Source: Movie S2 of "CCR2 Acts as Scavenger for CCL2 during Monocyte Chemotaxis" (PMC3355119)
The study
The authors expose freshly isolated, untransfected human blood monocytes to CCL2 fused to the red fluorescent protein mCherry, and film the cells and the chemokine to learn about the cells' own CCR2. Cells lie on glass coated with poly-D-lysine and Matrigel; the chemokine is dispensed from a micropipette at constant pressure.

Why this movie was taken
It is a higher-magnification (100×) 3D view of cells given 100 nM CCL2-mCherry, with no inhibitor mentioned. Single panel, tilted 3D view inside a white box with tick marks. Grey is the transmitted-light (DIC) image. Blue is a surface computed in Imaris from the mCherry fluorescence, so it marks where that signal was detected, not a second dye. The pipette also contains CCL2-mCherry; its position is not labelled. Confocal stacks (given as "7", probably planes per stack) were taken every 15 s; 13 frames, printed clock 17:10:05 to 17:13:05, about 3 min. A colour bar is labelled "Time". No scale value is readable.

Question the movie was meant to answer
Where is the CCL2-mCherry signal relative to the cells, and what do cells and signal do over time?

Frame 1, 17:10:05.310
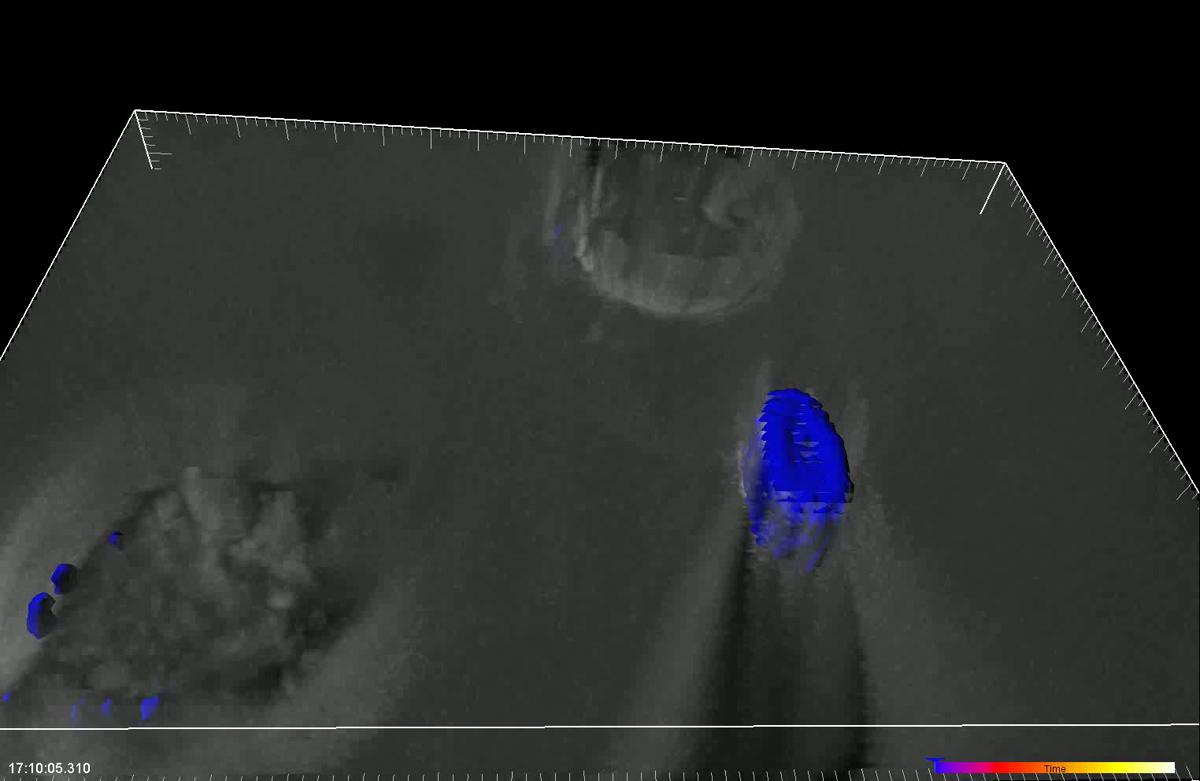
Human blood monocytes carry CCR2, a G-protein-coupled receptor that senses CCL2, the chemokine that draws them out of blood toward inflamed tissue. In other work, CCL2 binding activates Gi signalling, which drives actin remodelling and migration, while arrestin- and clathrin- or caveolae-linked routes can carry receptor and ligand inside. Here the receptor is native and unlabelled, so CCL2-mCherry reports only where the ligand accumulates: bound at the surface, internalized, or still in the pipette. The experiment asks whether cells collect it, and where, as they respond.

At this first time point, most detected chemokine is probably still in the pipette, since the largest surface caps a tapering, out-of-focus shaft; it should not be read as a loaded cell. The nearer monocyte has a rough, folded surface, consistent with an active cortex, and a few small CCL2-mCherry patches already lie along its margin, mostly on the side away from the pipette. The smoother, rounded cell beyond the tip has only a faint speck at its edge. The patches may be CCL2 gathered on clustered CCR2 or in early endosomes, but ligand stuck to the matrix or membrane is also possible. One frame shows neither movement nor uptake, and chemokine too dilute to pass the surface threshold would go unseen.

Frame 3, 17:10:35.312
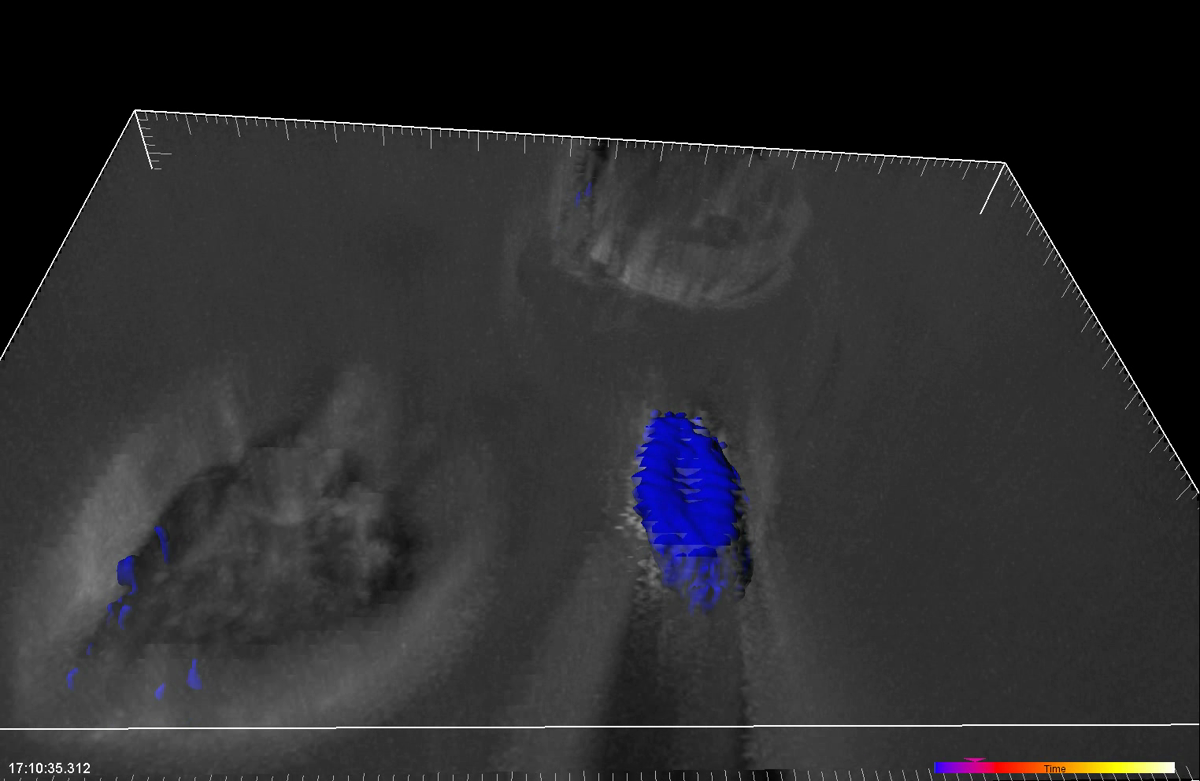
The nearer monocyte is moving toward the chemokine source and reshaping as it goes. Its body advances by about a quarter of its width in 30 s, and the folds on its surface rearrange, as expected if actin-driven protrusion and myosin contraction are remodelling the cortex. The far cell barely shifts, so drift of the whole field is an unlikely explanation. The pipette itself has moved toward the nearer cell, so the gap closes from both sides, and fluid flow could contribute to the cell's shift.

The CCL2-mCherry patches travel with this monocyte, which makes ligand stuck to the matrix less likely and favours chemokine held on or in the cell. They stay mainly at the margin away from the pipette, now its trailing side. This may reflect receptor-ligand clusters swept rearward by cortical flow, though they were already there at the start. The far cell still has only faint specks. Uptake remains unproven.

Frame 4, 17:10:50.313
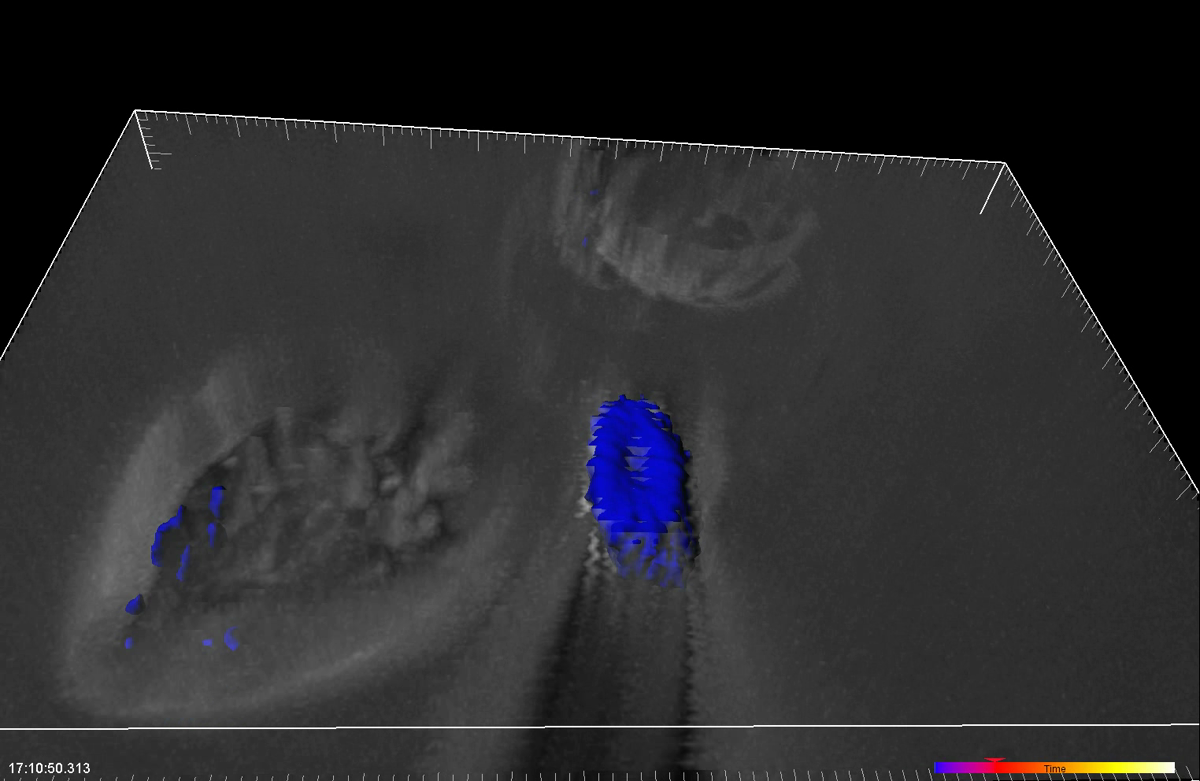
The nearer monocyte keeps crawling toward the chemokine source, and its front is now pushing out. Blunt lobes and folds have formed on the side facing the pipette, where the margin was more compact 15 s ago. They are probably actin-driven ruffles, though pressure-driven blebs could look similar. The rear advances by about as much as the front, roughly a fifth of the cell's width, so the cell is translocating and not just stretching. The pipette has again moved closer, while the far cell stays nearly in place.

The CCL2-mCherry patches move with the body and largely keep their arrangement along the trailing margin, with none detected in the new lobes. This strengthens the case that the cell carries the ligand, probably on clustered CCR2 or in vesicles near the rear. One marginal patch looks longer, which could be merging or added ligand, but a small intensity change near the detection threshold would look the same. The far cell's specks only flicker.

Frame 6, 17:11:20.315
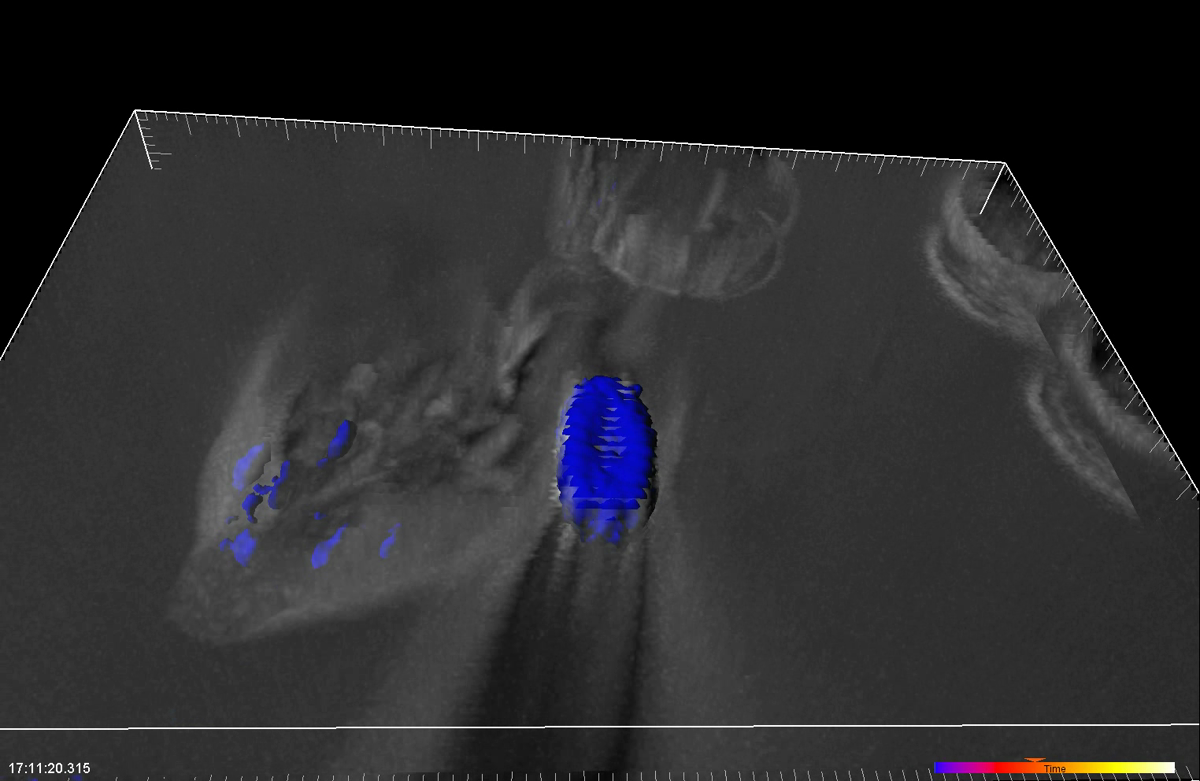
The nearer monocyte has polarized into a clear front and rear and has now reached the pipette tip. Its leading side stretches into a narrowing extension beside and just beyond the tip, ending close to the far cell, while the rear pulls in and tapers. This fits actin-driven protrusion at the front coupled to myosin contraction behind. The pipette moved only a little early in this interval and then stayed still, so the cell itself closed most of the gap. A further cell, perhaps two, enters from the opposite side. Opposing movements argue against uniform drift or one-way flow. The newcomers could be crawling toward CCL2, but their smooth rims show no ruffled front, so loosely attached cells being carried are also possible.

The CCL2-mCherry patches travel with the first monocyte and their total area nearly doubles within 30 s, at the rear margin as well as along the flank. The growth spans successive time points and happens as the cell moves farther from the viewer, so perspective and threshold flicker explain it poorly. The cell is probably collecting more ligand or concentrating it in clusters or endosomes; this view cannot tell which. The patches remain in the rear half, with none detected in the extension, and the newcomers show no detectable ligand.

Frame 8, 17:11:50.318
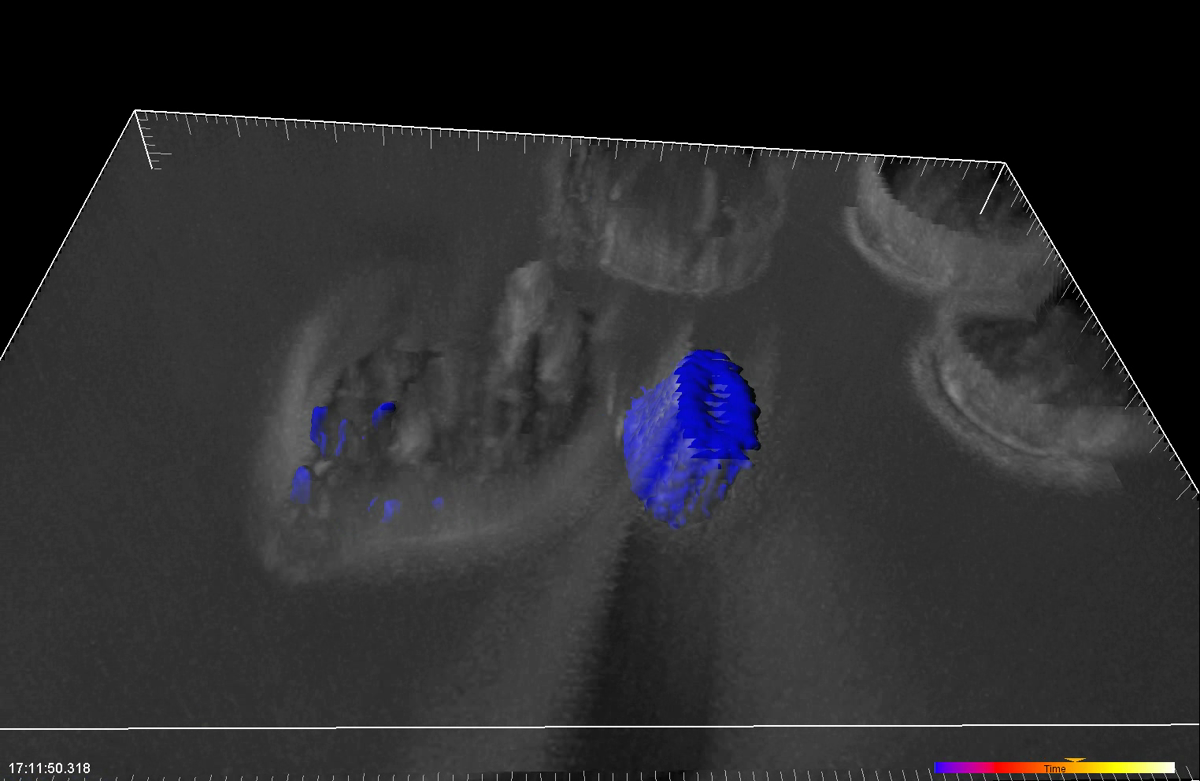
The nearer monocyte is pulling its rear in and becoming more compact, still shifting toward the source. Its rear advances more than its front, and the narrow extension is replaced by a broader, folded front with one upright lobe. Rear retraction of this kind usually depends on myosin contraction and release of adhesions. The pipette has now moved away from this cell, so the cell is following a moving source and a small gap has reopened. Two newcomers are now clearly separate, both still advancing from the opposite side, while the far cell stays put.

The CCL2-mCherry patches remain in the rear half, but those along the flank shrink over successive time points and the rear cluster breaks into fewer pieces. This tempers my earlier suggestion of continuing accumulation: ligand may be redistributing, dissociating or moving inward, or falling below threshold. The newcomers still show none. The larger surface at the pipette could reflect released chemokine or a tilt or focus change, so it is not evidence of uptake.

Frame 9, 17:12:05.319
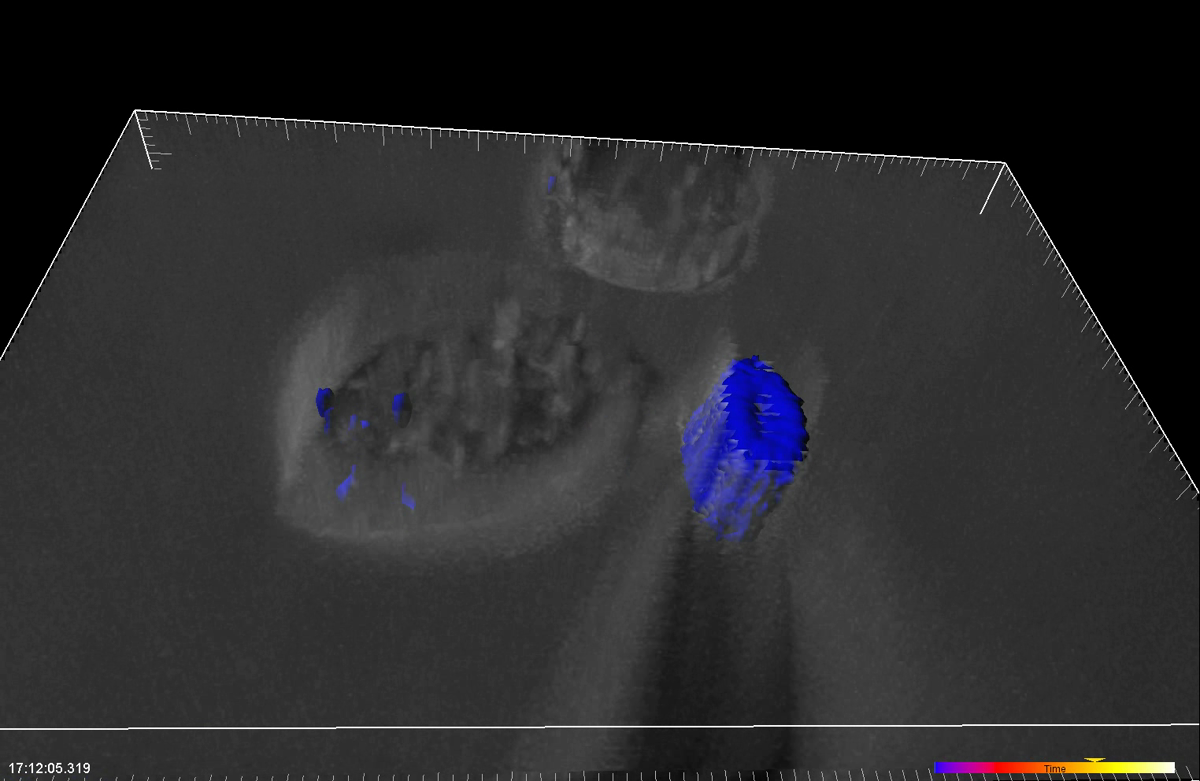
The nearer monocyte becomes smoother and rounder as it keeps edging toward the chemokine source, which has moved farther away. Its upright lobe has sunk into a lower, folded surface and its flank has drawn in, as cortical contraction would produce, yet the front still creeps forward by roughly a tenth of the body length and the rear follows by somewhat less. Contraction and protrusion are therefore both at work, and the cell is not simply gathering in.

CCL2-mCherry stays in small, separate patches that travel with the rear half, which fits ligand held on or in the cell. Their total area drops by about two-fifths in 15 s, too much for the small change in viewing distance, so the decline that began in the previous interval continues. The patches could be dispersing, losing ligand, or slipping below the detection threshold; surface clusters and endosomes still cannot be separated.

Both newcomers vanish together within 15 s, far faster than they had approached, while the two other cells remain. The pipette was moving toward their side at the time. They were probably weakly attached or floating and were pushed away or lifted out of the imaged depth, so their approach is poor evidence of attraction to CCL2. The far cell shows a single speck of ligand, no more than earlier flicker.

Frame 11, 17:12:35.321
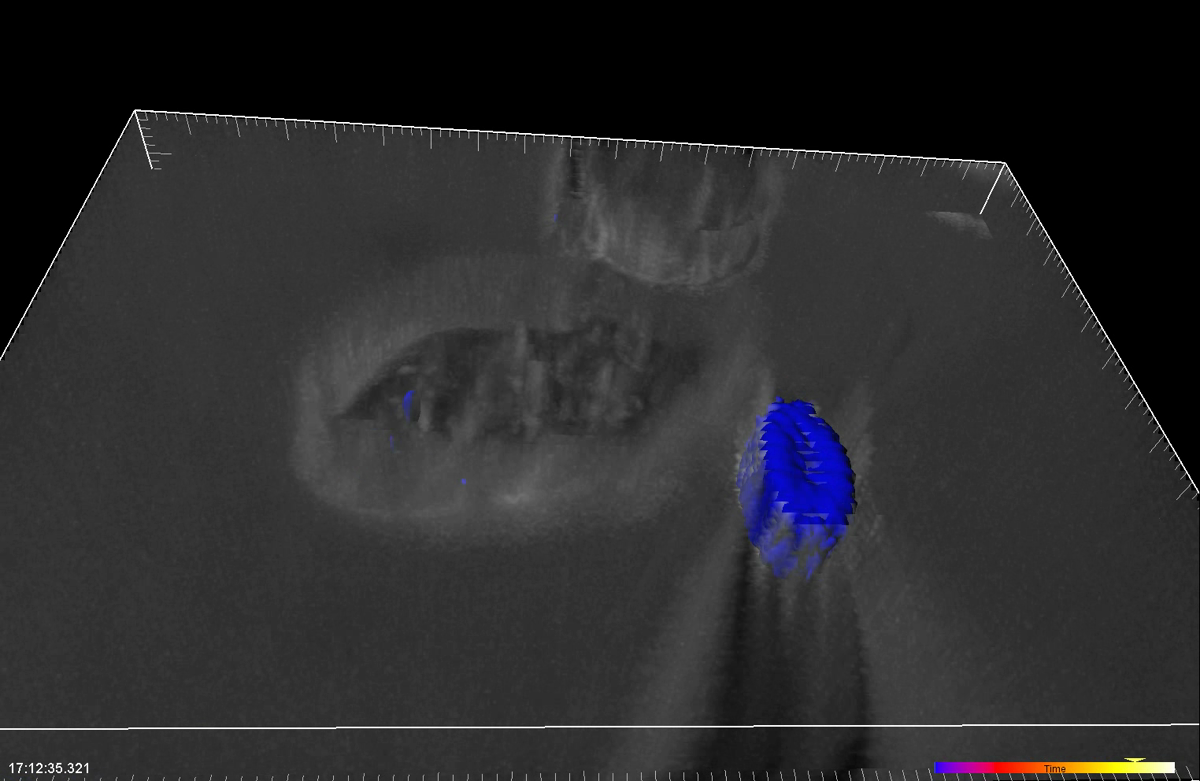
The nearer monocyte has switched to stretching, with its front extending toward the retreating chemokine source. The leading side advances about three times as far as the rear over 30 s, and the body becomes longer, narrower and lower, as expected if actin-driven protrusion outpaces rear retraction. The gap does not widen although the pipette pulls farther away, which fits continued CCL2 sensing, though drag from the moving pipette could contribute.

This monocyte loses nearly four-fifths of its remaining detectable CCL2-mCherry: the rear-margin patches shrink first and then vanish, leaving one small patch farther in and a couple of specks. Ligand may be dissociating, dispersing among smaller vesicles or being degraded after uptake. Bleaching is also possible, and a focus change is plausible because surface detail softens in the far cell too. The signal at the pipette persists and the tip stays close, so chemokine supply has not obviously failed. Net accumulation by this cell is therefore not supported in this interval, and loss of signal does not prove internalization.

A sliver of a ligand-free cell reappears at the side where the newcomers vanished, while the pipette is still moving toward that side. Its return is therefore not simply the pipette dragging it along.

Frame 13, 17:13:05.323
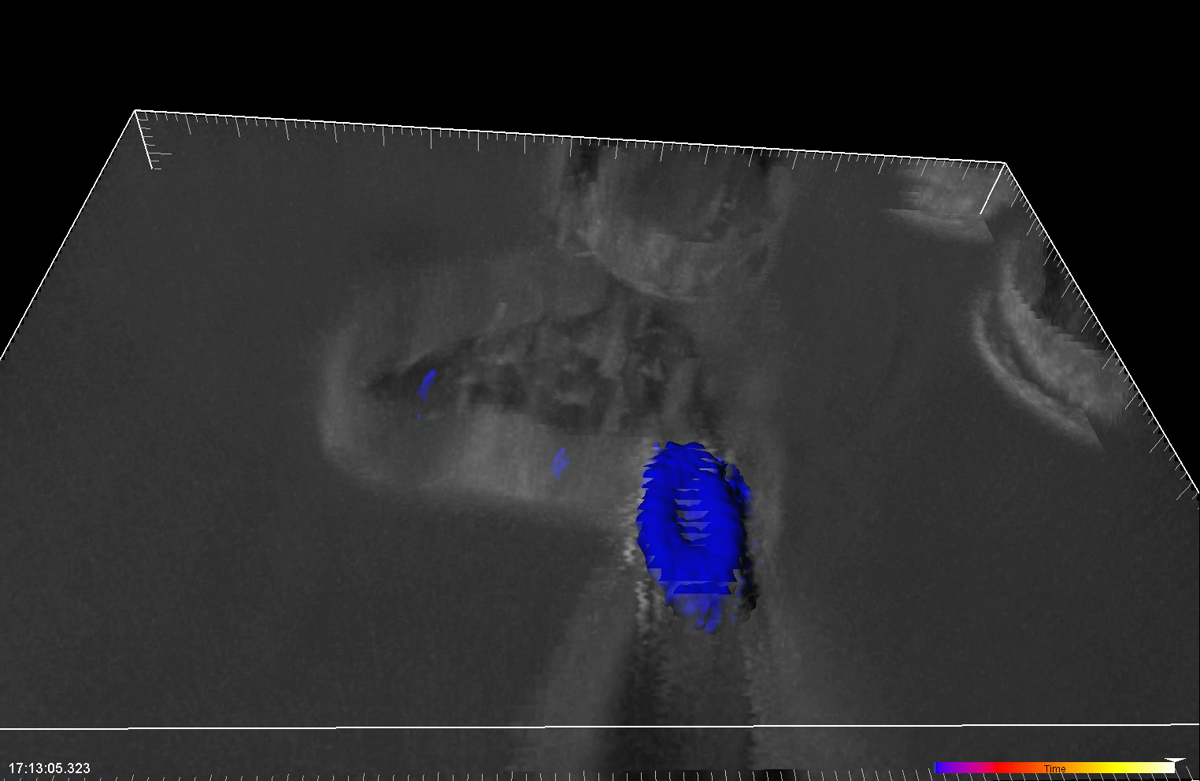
The nearer monocyte is pulling its rear in while its front stops advancing, so it shortens slightly, as myosin contraction and adhesion release would produce. Its broad front now lies against the far cell in this view and does not turn toward the tip. The chemokine source comes back beside its leading flank, mostly in the last 15 s, so the closing gap is due to the pipette and not to crawling.

Detectable CCL2-mCherry recovers a little. One patch near the rear persists and grows slightly, two specks behind it appear and go within 30 s, and a patch appears on the flank facing the pipette only in this last frame. That patch could be freshly bound ligand, but one frame cannot separate this from threshold flicker or leaked chemokine.

Two cells without detectable ligand have come in from the side where the newcomers vanished, while the far cell stays put. In the last 15 s one advances and the other draws back slightly, so they do not move as one with the pipette. They may be the same cells, loosely attached and shifted by local flow, or cells crawling independently; their paths do not show attraction to CCL2. The movie supports directed movement of one monocyte with sparse, changing ligand clusters, but does not prove CCR2-dependent uptake.

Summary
Monocytes sense CCL2 through CCR2. In other work, this receptor drives actin reorganization and polarization, and is carried inside through arrestin and clathrin (PMC2923182). Here one monocyte moved toward the CCL2 pipette for most of the movie, in alternating phases. It advanced and pushed out lobes toward the source (17:10:05–17:10:50), polarized and reached the tip (17:11:20), then drew in its rear and became compact and rounder while still edging forward (17:11:50–17:12:05). It stretched again as the source retreated (17:12:35), then stopped advancing and shortened slightly, with its front against the far cell and not turned to the tip (17:13:05). The pipette itself moved repeatedly, so flow or drag may have contributed.

A few CCL2-mCherry patches, already present at the start, travelled with this cell, mostly in its rear half. Their total area stayed nearly level until 17:10:50, almost doubled by 17:11:20, fell to under a tenth of that peak by 17:12:35, and recovered to about a fifth at the end, partly through a patch on the pipette-facing flank. A far cell stayed in place with only faint specks. Two ligand-free cells approached, vanished by 17:12:05, and such cells were coming back from 17:12:35.

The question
The movie answers partly. Most detected CCL2-mCherry stays at the pipette. Cell-associated signal is confined mainly to small patches along the rear and flanks of the migrating monocyte, which carries them as it moves (17:10:05, 17:10:50, 17:11:50, 17:12:05). This favours ligand held on or in the cell over ligand stuck to the matrix. The patches rise as the cell reaches the tip, then fall although the tip stays close. The thresholded surface cannot separate membrane-bound from internalized ligand, and binding was not seen to begin. This movie alone cannot show CCR2 dependence or true chemotaxis. The companion movie with a CCR2 antagonist supports CCR2 dependence: over 12 min its cells stay round and nearly in place with no detectable ligand spots, although its pipette is also dimmer.

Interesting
First, the ligand patches sit at the rear while the front advances toward CCL2. Companion movie S1 shows the same in several polarized cells, so I am fairly sure of the position but unsure of the cause. Rearward cortical flow could sweep receptor-ligand clusters there, or endosomes could gather behind the nucleus. In the pertussis toxin companion movie, unpolarized cells still gain ligand spots, so collecting ligand does not seem to require Gi-driven polarization. Co-imaging CCR2, a membrane dye and Rab5, with and without actin or myosin inhibitors, would separate these.

Second, the cells differ: one moves with ligand, the far one is stationary with almost none, and the newcomers carry none. Monocyte subsets differ in CCR2 level, but adhesion, time of exposure or distance from the source could also explain this. Confidence is low with so few cells. Staining CCR2, CD14 and CD16 after filming under uniform CCL2 would test it.

Third, detectable ligand falls more than tenfold within 75 s of its peak while the cell still moves toward a nearby source. In companion movie S3, spots fade over several minutes after the pipette is removed, so loss does occur but more slowly. The faster fall here may owe much to focus, bleaching or threshold, with dissociation, degradation or dispersal adding to it. The fall in the displayed surface is secure; its cause is not. Raw intensity over full stacks, bleaching controls, acid wash and lysosomal inhibitors would distinguish them.

